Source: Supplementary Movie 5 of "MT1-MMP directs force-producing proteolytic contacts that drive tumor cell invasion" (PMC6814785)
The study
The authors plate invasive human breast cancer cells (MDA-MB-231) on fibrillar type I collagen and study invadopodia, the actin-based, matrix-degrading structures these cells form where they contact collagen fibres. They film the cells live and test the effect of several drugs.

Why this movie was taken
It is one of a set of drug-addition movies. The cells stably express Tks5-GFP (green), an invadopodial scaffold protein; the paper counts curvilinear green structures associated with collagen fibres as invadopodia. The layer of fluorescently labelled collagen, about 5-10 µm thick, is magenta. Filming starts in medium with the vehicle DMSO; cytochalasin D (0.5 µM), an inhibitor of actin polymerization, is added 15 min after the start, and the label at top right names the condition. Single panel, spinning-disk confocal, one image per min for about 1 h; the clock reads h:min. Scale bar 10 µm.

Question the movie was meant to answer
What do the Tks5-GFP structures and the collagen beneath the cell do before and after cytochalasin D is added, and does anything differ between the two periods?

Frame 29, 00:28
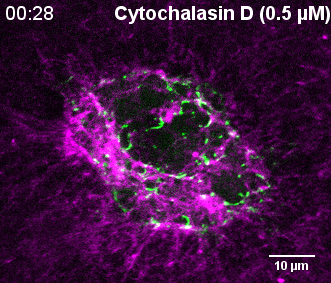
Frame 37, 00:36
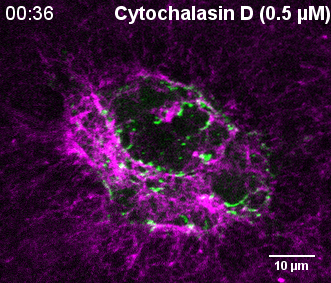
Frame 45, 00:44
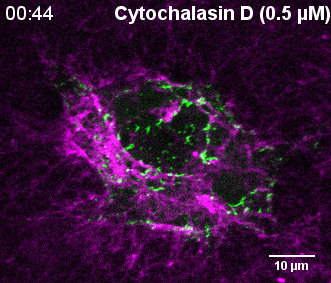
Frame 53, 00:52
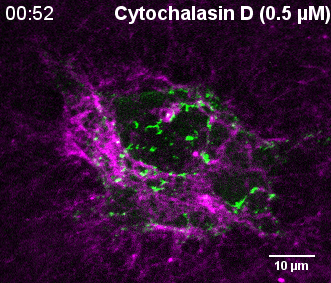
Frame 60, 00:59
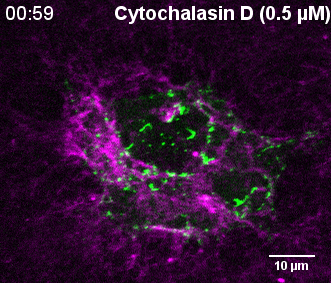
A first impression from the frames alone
Tks5 spots, rods and a hook form in drug away from any visible fibre. Seen: spots multiply from about 00:38, then become fewer and larger. A dense patch at 00:50-00:52 loosens and returns as a bright hook at 00:58-00:59, and a branched strand near the clump shortens to a rod. In this paper's scoring, curved Tks5 on fibres counts as invadopodia, yet these curved bodies have no obvious fibre. Inference: Tks5 may bind curved or phosphoinositide-rich membrane, or ride on actin aggregates. If so, Tks5 curvature would not by itself require collagen or active pushing.

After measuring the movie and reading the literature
Invadopodia protein regathers off collagen under cytochalasin
In the one filmed cell given cytochalasin D, the scaffold protein Tks5 first left its collagen-gripping arcs and about 23 minutes after the drug was gathering again as spots, rods and a hook over a patch where, by the end, no collagen could be seen beneath them.

The mechanism cannot be tested here: there is no actin, lipid or depth channel, and only one cytochalasin cell.

Before drug, Tks5 forms arcs, many on collagen: in the future clearing, collagen under Tks5 exceeds its surroundings by about 25 grey levels. Punctate Tks5 there halves before drug as the clearing widens, then falls a further 3.5-fold to a minimum at 00:34. The paper reports this disassembly.

Something the text does not mention follows. Between 00:37 and 00:41 spots in the clearing rise from 7 to 17; at 00:51-00:52 they are fewer (9-10) and larger, and by 00:59 there are 13. Punctate Tks5 passes its level at drug addition but not that at the movie's start. Tks5 elsewhere changes by only 2-7% during the rise and collagen sharpness is steady, so gain or focus is unlikely. From 00:44 no positive collagen excess lies beneath the bodies. At 00:38-00:43 a small excess (3.1±1.8) is not excluded, so the first spots may touch faint fibres. Nor is birth from nothing shown: only 4 of 40 sightings at the rise had no dim signal nearby a minute earlier. The hook is one continuous body that compacts, stretches, dims and thickens; the branched strand becomes a bent rod.

So the spots, rods and hook are real, while "form away from fibre" is shown only for their later life. The interpretation cannot be decided. Fibre-poor Tks5 is not drug-specific: it makes up 10-14% of Tks5 area in this cell before drug and up to 16% in the Y27632 movie; the late fibre-free area equals that at the start. The rebound occurs in 0 of 5 other movies: CK-666 shows a larger fibre-free share (8%) but no more such bodies, and control, GM6001, blebbistatin and Y27632 cells show no late rise.

My leading account, at about 45%, is that partial actin poisoning gathers residual actin and its partners into cortical clusters. In HeLa cells low latrunculin produces larger actin clusters after 10-12 min that grow and become fewer; separately, Tks5 joins small cortical actin clusters in NRK cells without collagen. That paper does not show Tks5 in the drug-induced clusters. Fragments released from fibres and coalescing are a close rival (28%).

Fig. 7a insets and the Fig. 7c kymograph display such bodies, and fibre-based scoring would leave them out. This is a modest new case of a known kind. F-actin and PI(3,4)P2 markers with Tks5 in z-stacks, in several cytochalasin-treated cells, would decide.

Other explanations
1. Residual invadopodia fragments released from fibres that slide over the clearing and coalesce (28%). For: Tks5-rich margin adjacent; only 4 of 40 sightings at the rise are free of a dim neighbour; CK-666 arcs shrink into persistent rods. Against: clearing signal passes through a minimum at frame 35 before recovering 3-5-fold.
2. Tks5 on phosphoinositide-rich folds, ruffles or endosomes (12%). For: the TKS5 PX domain binds PI(3,4)P2; bodies bend and loop. Not testable here.
3. Thin, unlabelled or cleaved collagen under bodies (10%). For: excess +3.1±1.8 at frames 39-44, so the first spots may lie on faint fibres; dim fibres could be missed. Against: -2.3 to +0.5 from frame 45, where the same test gave 24.7±2.8 before drug.
4. Out-of-plane cortex brought into view as the cell changes shape (5%). For: z-stacks were taken (11 planes, 0.5 µm) but the text read does not say what the movie shows. Against: steady red sharpness and outside signal.
5. Noise or display scaling: rejected (negative-image count 0-1).

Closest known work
PMC5708734 (opened, passages), nearest: same - Tks5, Tks4, cortactin and N-WASP join cortical actin clusters without collagen; after 200 nM latrunculin A the native clusters vanish in 1-2 min, then larger actin clusters appear at 10-12.5 min in HeLa, growing in size and falling in number. Differs - NRK and HeLa cells, no invadopodia on collagen; Tks5 not reported in the drug-induced clusters; NRK formed none; CK-666 removed native clusters. Left as new: Tks5 itself regathering, in an actin poison, over a collagen-poor patch of an invadopodia-forming cancer cell (one cell).
PMC7480108 (opened, passages): collagenolytic invadopodia; TKS5 PX domain binds PI(3,4)P2, SHIP2 present at collagen-associated invadopodia. My word search returned no cytochalasin or latrunculin result.
PMC6814785 (source, opened): displays but, in the passages read, does not discuss the bodies.
PMC5316839 (abstract only): cortical actin asters and stars in HeLa, driven by Arp2/3.

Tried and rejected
Shift-correlation on 5-frame averages gave a diffuse late correlation of 0.02-0.14 without a clear central peak; it does not by itself show zero overlap, and moving bodies blur it, so a per-frame ring test followed. An absolute-threshold fibre-free score (CytoD 0-2% at 00:12-00:24 to 19-24% late, 9% at frame 1; CK-666 1-2% to 11%) was replaced by a distance-to-fibre score; both show the late CytoD rise and both show fibre-poor Tks5 at the start. Noise, gain and focus rejected as the cause of the frame 38-43 rise. A patch that vanishes and re-forms as a hook rejected: one body is traceable. De novo birth in the clearing: not supported by the neighbour test (4 of 40).

